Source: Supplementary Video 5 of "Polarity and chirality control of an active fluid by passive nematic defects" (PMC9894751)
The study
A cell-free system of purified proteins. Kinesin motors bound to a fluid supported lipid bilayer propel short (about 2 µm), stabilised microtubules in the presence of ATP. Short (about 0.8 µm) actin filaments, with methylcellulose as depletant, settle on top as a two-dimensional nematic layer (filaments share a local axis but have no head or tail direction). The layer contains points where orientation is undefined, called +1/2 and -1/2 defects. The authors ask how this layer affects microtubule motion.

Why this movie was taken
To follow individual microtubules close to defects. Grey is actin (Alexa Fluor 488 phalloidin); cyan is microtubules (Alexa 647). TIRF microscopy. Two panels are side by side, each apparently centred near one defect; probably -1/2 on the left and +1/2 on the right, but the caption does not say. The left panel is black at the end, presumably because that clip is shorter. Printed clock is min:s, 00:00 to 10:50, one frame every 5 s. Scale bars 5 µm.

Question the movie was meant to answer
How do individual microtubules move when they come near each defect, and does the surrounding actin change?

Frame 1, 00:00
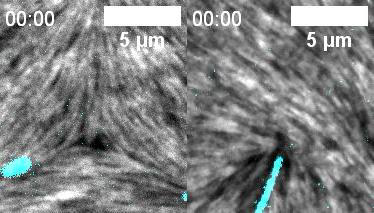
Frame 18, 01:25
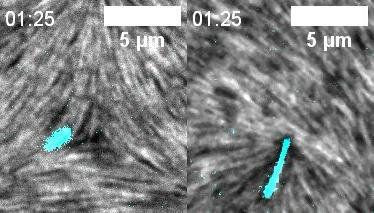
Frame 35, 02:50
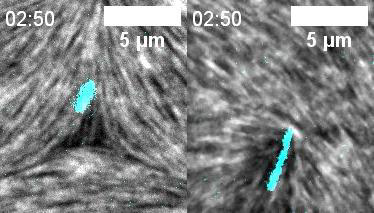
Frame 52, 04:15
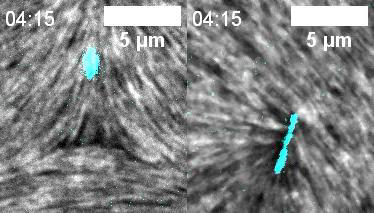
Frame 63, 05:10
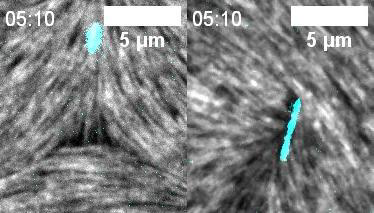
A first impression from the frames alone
Microtubule and arch turn in opposite senses, sharing the correction of a ~70° mismatch. Seen: the rod turns about 45° one way over the movie. The actin beside its path ends about 25-30° steeper, turned the other way toward the rod. Together these roughly close the initial ~70° mismatch to the final ~10°. The steeper actin extends well beyond the rod's width on the flank away from the fan, so the axis of the comet-shaped defect may itself have rotated. Inference: torque is reciprocal. The nematic turns the rod and the rod turns the nematic, so one microtubule may reset the heading of a +1/2 defect. The two angles are not from one material patch, and defect translation or spontaneous rotation could give part of the actin change.

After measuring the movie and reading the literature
One gliding microtubule bends a passive actin defect
In one movie clip, the actin arch capping a comet-shaped defect turned about 25-30 degrees towards a long microtubule pushing across it, while the microtubule turned 46 degrees the other way, mostly later; the paper already reports such bending as temporary, and nine other long microtubules that touched defects had no such effect.

A 4 µm microtubule climbs out of the core of a +1/2 defect in passive actin and crosses the arch that caps it. The first reader saw rod and arch turn towards each other and proposed that one filament may reset a defect's heading.

The proposal fails as a general rule in the test I could run. In Video 2, nine contacts by microtubules of 3 µm or more, lying at least 40° from the arch, gave no arch rotation beyond the microtubule-free range; only 1 of 9 went towards the rod. Microtubule-visited defects rotate no more than others. Those contacts were short and may not be full crossings, so they do not overrule what is seen here. They confine it to one rod at one defect.

In this clip the opposite turning is real. The rod rotates 46° counter-clockwise. With the rod masked, the fitted axis moves clockwise from -129° to about -160°, after a peak near -169°; actin ahead of the core changes by -25°, against -2° early on. A dark halo round the rod could fake 8-18° of the inner fit, so the peak is inflated, but the last value is read after the rod has left.

The details need correcting. The arch and right flank steepen while most of the fan stays put, and the core shifts 1.2 µm. The arch yields first; the rod makes its last 28° after the arch has stopped. Mismatch beside the rod's head falls from 80° to 37°, not 10°.

That this rod moved this arch is likely, by inference. The axis is quiet before the crossing and then moves 44° in 55 frames, against at most 16° in microtubule-free windows of similar length, though one free 20-frame window reached 25.6°. The inner ring moves before the outer. The -1/2 defect in the left panel barely changes. In Video 7 one defect turns in the expected sense under a bundle. Torque and drag are not separated.

The paper already reports the deformation. Its text and Supplementary Fig. 4 describe microtubules pulling a +1/2 arch, which recovers and is judged negligible; its model turns microtubules only. What is left is a measurement of angles and their order in one event.

Whether the tilt lasts cannot be tested. It remains when the clip ends, but Fig. 3c labels this clip as 60 s while the movie reads 10:50, so the stretch after the rod left is about 10 s or 170 s. I read this as a measured case of a known deformation.

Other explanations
1. Spontaneous change of the defect: about 15%. For: a microtubule-free 20-frame window in Video 2 reached 25.6°, above this clip's 20-frame maximum of 21.9°, at one unsteady defect; and 0 of 9 long rods there gave a response. Against: quiet first 36 frames, change centred on the path, and the 54-frame limit of 16°.
2. Core displacement alone: about 5%. Against: arch sectors change -17 to -33° in the core's own frame.
3. Image artefact from the rod's dark flanks: about 10% as the main cause. It can give 8-18° in the inner fit while the rod spans the core. Against: ~31° remains in frames 118-131, and the 2.3-3.9 µm ring changes ~22°.
4. Lasting reset of heading (about 10%). Needs a long actin record after the crossing; cannot be run, the clip ends. Supplementary Fig. 4 recovers by 60 s. Fig. 3c labels this clip as 0-60 s, the movie as 10:50, so the stretch after the tail leaves is ~170 s or ~10 s.

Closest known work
PMC9894751 (source, opened): nearest. Same: a microtubule escaping a +1/2 defect deforms the passive actin arch. Left as new: only the angles and their order for one rod, and the part still present when the clip ends.
PMC13044720 (opened, passages): rods beside an active nematic film are turned to the director and leave the order unperturbed; no reverse effect.
PMC9929493 (not opened, abstract): +1/2 defects rotate under activity gradients, theory.
PMC5793522 (not opened, abstract): particles locally deform a nematic; general precedent.
Searches found no paper on one gliding filament resetting a +1/2 heading; they did not find the work on swimming bacteria in liquid crystals either, so the search is incomplete.

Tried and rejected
- General reciprocal torque: contact-by-contact test in Video 2 negative, 0 of 9 long rods; occupied and free windows alike.
- After-contact tilt in Video 2: 0 of 7 long rods beyond the null (7.3°), 5 of 7 in the towards sense, mean 0.5°.
- Rigid rotation of the comet: rejected, fan mostly fixed.
- Simultaneous mirror turning: rejected.
- Final 10° mismatch: not reproduced, 37°.
- Video 7 as a clean repeat: limited; several microtubules, the core moves, and the axis returns from -86° to about -65° then -70° once the bundle leaves.
- Video 3 as control: no actin.

